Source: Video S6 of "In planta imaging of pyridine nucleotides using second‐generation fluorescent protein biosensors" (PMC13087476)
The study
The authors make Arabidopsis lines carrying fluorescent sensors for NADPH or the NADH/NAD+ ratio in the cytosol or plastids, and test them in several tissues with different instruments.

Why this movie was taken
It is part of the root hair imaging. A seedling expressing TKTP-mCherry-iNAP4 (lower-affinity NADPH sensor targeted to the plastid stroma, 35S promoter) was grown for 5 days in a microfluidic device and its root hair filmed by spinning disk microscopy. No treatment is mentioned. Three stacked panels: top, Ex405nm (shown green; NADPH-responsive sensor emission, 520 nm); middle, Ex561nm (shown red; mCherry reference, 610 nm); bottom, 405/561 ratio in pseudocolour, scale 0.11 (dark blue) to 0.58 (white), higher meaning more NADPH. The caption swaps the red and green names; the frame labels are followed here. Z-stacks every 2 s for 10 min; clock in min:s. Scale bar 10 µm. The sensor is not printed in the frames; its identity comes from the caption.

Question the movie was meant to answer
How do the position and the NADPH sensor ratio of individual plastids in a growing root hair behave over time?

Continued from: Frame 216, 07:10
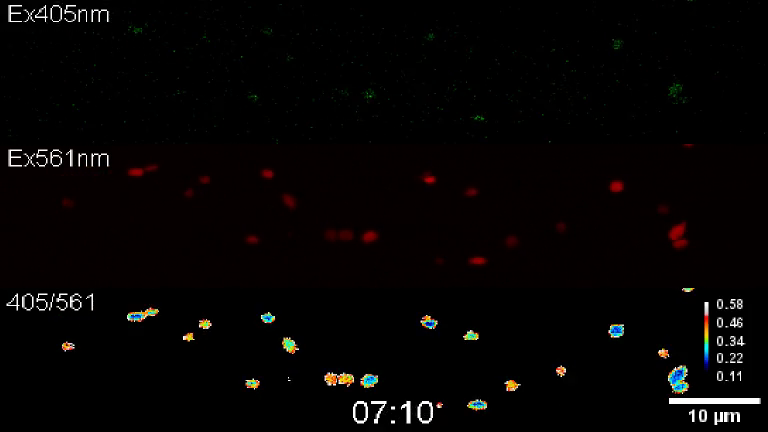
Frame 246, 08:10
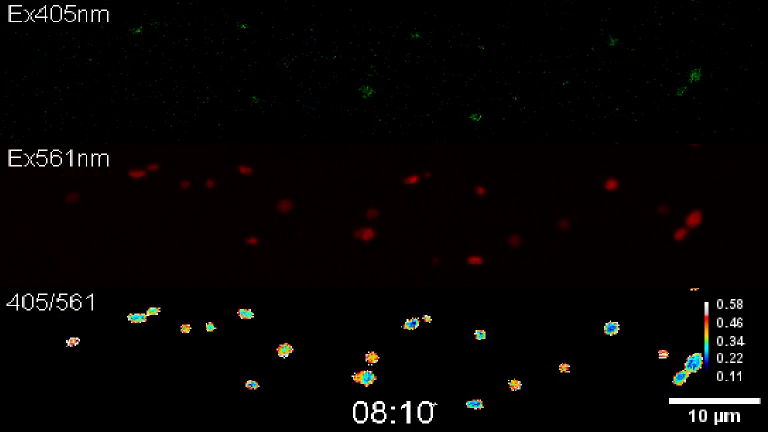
The root hair returns to short-range shuffling after the largest plastid's fast run: apart from one member of the left-hand cluster, no plastid followed here shifts more than about 3 µm between sampled positions, so long-distance transport comes in bouts. An upper plastid backs up nearly 3 µm by 07:20, then creeps. A neighbour advances about 2 µm by 07:40 before reversing by slightly more, which fits weak or alternating actin-myosin engagement, still inferred.

In the left-hand cluster, two dim plastids hold a line until 07:40, swing obliquely and part by 08:00. The outer one pivots about 4 µm to lie beside their bright partner and the inner one overlaps it, a rearrangement among loosely associated bodies rather than fusion. The largest plastid turns around the plastid it met, then moves about 2 µm forward, staying close to it at 08:10.

The largest plastid stays low in ratio, while the reversing neighbour reads slightly higher as its mCherry dims. One small, nearly stationary plastid drifts lower without obvious mCherry change, a possible NADPH fall, but its signal is too weak to be sure.

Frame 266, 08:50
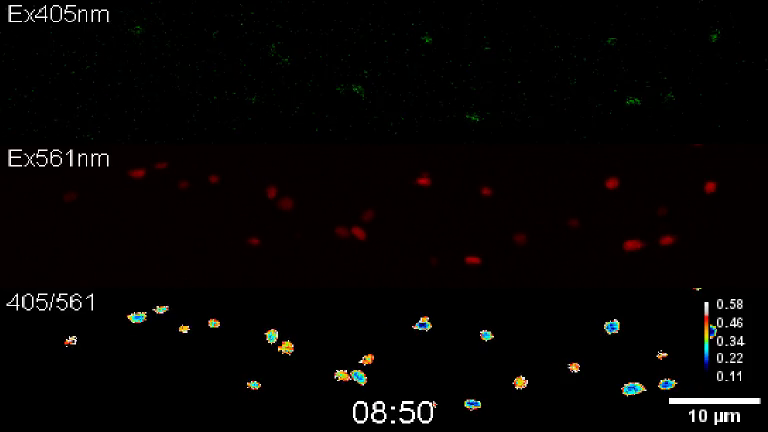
The root hair reverses its largest plastid after more than half a minute of slow shuffling. The plastid and its partner creep back less than 1 µm together until 08:36, overlap by 08:44, and by 08:50 lie about 4 µm apart with the larger body now behind. Judged by size, the largest plastid has passed its partner and backed up about 6 µm, with a burst of more than 1 µm/s, so its forward run did not commit it to one direction; reversal probably reflects a new actin-myosin track or strand. Just after that burst a third bright plastid enters from beyond the field: it appears at the upper edge near the right end at 08:46 and travels inward at 1.1–1.5 µm/s. Two backward runs starting within seconds of each other could share a local flow, although the dim plastid between them stays almost still.

Elsewhere, an upper plastid moves nearly 4 µm by about 08:24 and parks beside a dim neighbour. In the left-hand cluster, the overlapping dim plastid separates from its bright partner by 08:44, again as an independent body.

The reversing plastid and its partner stay low. A small upper plastid that read lower at 08:10 reads higher again; if it is the one flagged earlier, its possible NADPH fall was not sustained.

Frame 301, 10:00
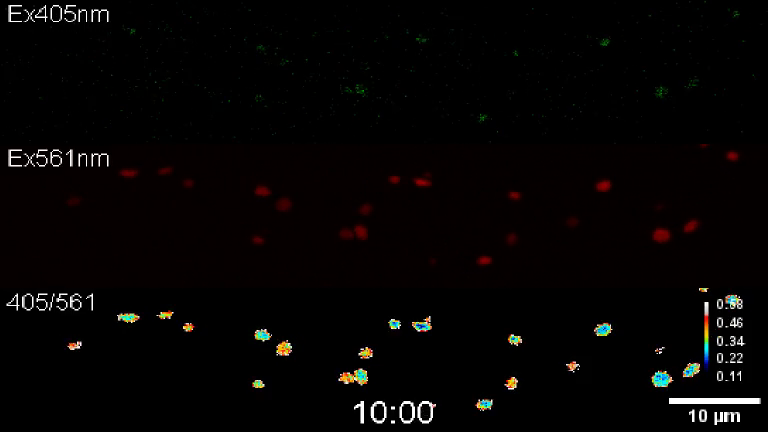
The root hair ends the movie with another single-plastid run. A small plastid in the upper left stays almost still until 09:36, then covers about 19 µm by 10:00, close to 1 µm/s until about 09:52 and about half that afterwards, and arrives just behind a parked plastid. Its former neighbours barely shift, again favouring individual actin-myosin engagement or a narrow strand, still inferred.

The largest plastid and its partner back up a little over 2 µm together, then advance about 6–7 µm and 5 µm, touching at 09:14–09:24 before separating slightly. This suggests shared local drag without lasting attachment. The third bright plastid backs up about 3 µm by about 08:56, rests, and after 09:36 travels back toward the upper edge where it came in, reaching it by 10:00, as if using one route both ways. Near the lower edge, a plastid parked since the start slides back about 2 µm by 09:34, then advances about 3 µm by 10:00. Its long rest was reversible, not permanent fixation.

The small runner reads lower at 10:00 as its mCherry brightens, while the largest reads marginally higher but remains low. Over ten minutes, plastid position changes in bouts and both directions; no sustained NADPH change can be tied to movement, though dim plastids leave this unresolved.

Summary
The root hair distributes its plastids by stop-and-go transport of individuals, in both directions. This fits intermittent engagement with actin-myosin tracks or narrow cytoplasmic strands, neither labelled here. Plastids spend well over nine-tenths of their tracked time slower than 0.3 µm/s. Bursts at about 00:18–00:36 and 01:26–02:22 alternated with parking and slow carriage at 0.3–0.5 µm/s. Plastids met, overlapped, rotated together and parted: a joined pair turned by 03:16 and had separated by 03:30. The bright largest plastid advanced only gradually at first, then covered about 26 µm between about 06:52 and 07:10, peaking near 3 µm/s, and reversed by 08:50. Its net displacement over ten minutes was roughly 33 µm. That peak lies within the range of mitochondria in growing Arabidopsis root hairs, whose movement depends on actin (PMC2694364). Its neighbours mostly stayed put, arguing against one bulk stream. At 09:36–10:00 another plastid ran about 19 µm. Stromal iNAP4 ratios showed no lasting response to starting, stopping, contact or reversal. Neither the tip nor growth was visible.

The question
Partly. Position is answered clearly: plastids move independently, in bouts, with frequent parking and reversals (00:18–00:36, 03:30–04:00, 06:54–07:10, 09:36–10:00). The NADPH part is not answered well, because the displayed ratio follows mCherry brightness almost completely: across all plastids and times, dimmer means higher (rank correlation about −0.95). The median ratio rises from about 0.22 to 0.35 over ten minutes while total mCherry falls by half. At equal brightness it changes by only about 5%, so fading sensor over a fixed background explains most of the rise. The NADH/NAD+ sensor in another root hair (Video S4) shows the same inverse link and rise. Small NADPH changes or differences between plastids could be hidden. The largest plastid reads nearly the same parked before and after its run; the dip during the run goes with displaced exposures. Behaviour relative to tip growth is not answered.

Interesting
1. One plastid near the lower edge stays within about 1.5 µm for almost nine minutes while others travel far, then slides back about 2 µm and forward about 3 µm before 10:00. It could be held by a releasable link to cortical actin or the ER; transient plastid–ER contacts are known to affect plastid movement (PMC10726010). Its parking and release are certain; the cause is not. Image plastids with actin and ER markers, then apply latrunculin B.

2. Plastids repeatedly pair and part, including the largest one and its companion (00:24–02:14). This could reflect stromule tethers, adhesion or a shared strand. Separation is certain, tethering speculative. Test with an outer-envelope marker and photoactivatable stromal protein to detect exchange.

3. A dim plastid near the right end reads high throughout, about 0.38 at first and near 0.5 later. It needs no distinct redox state: other plastids of the same brightness read the same. Compare background-corrected ratios with an NADPH-insensitive control sensor at matched brightness, and calibrate by perturbing the oxidative pentose phosphate pathway.

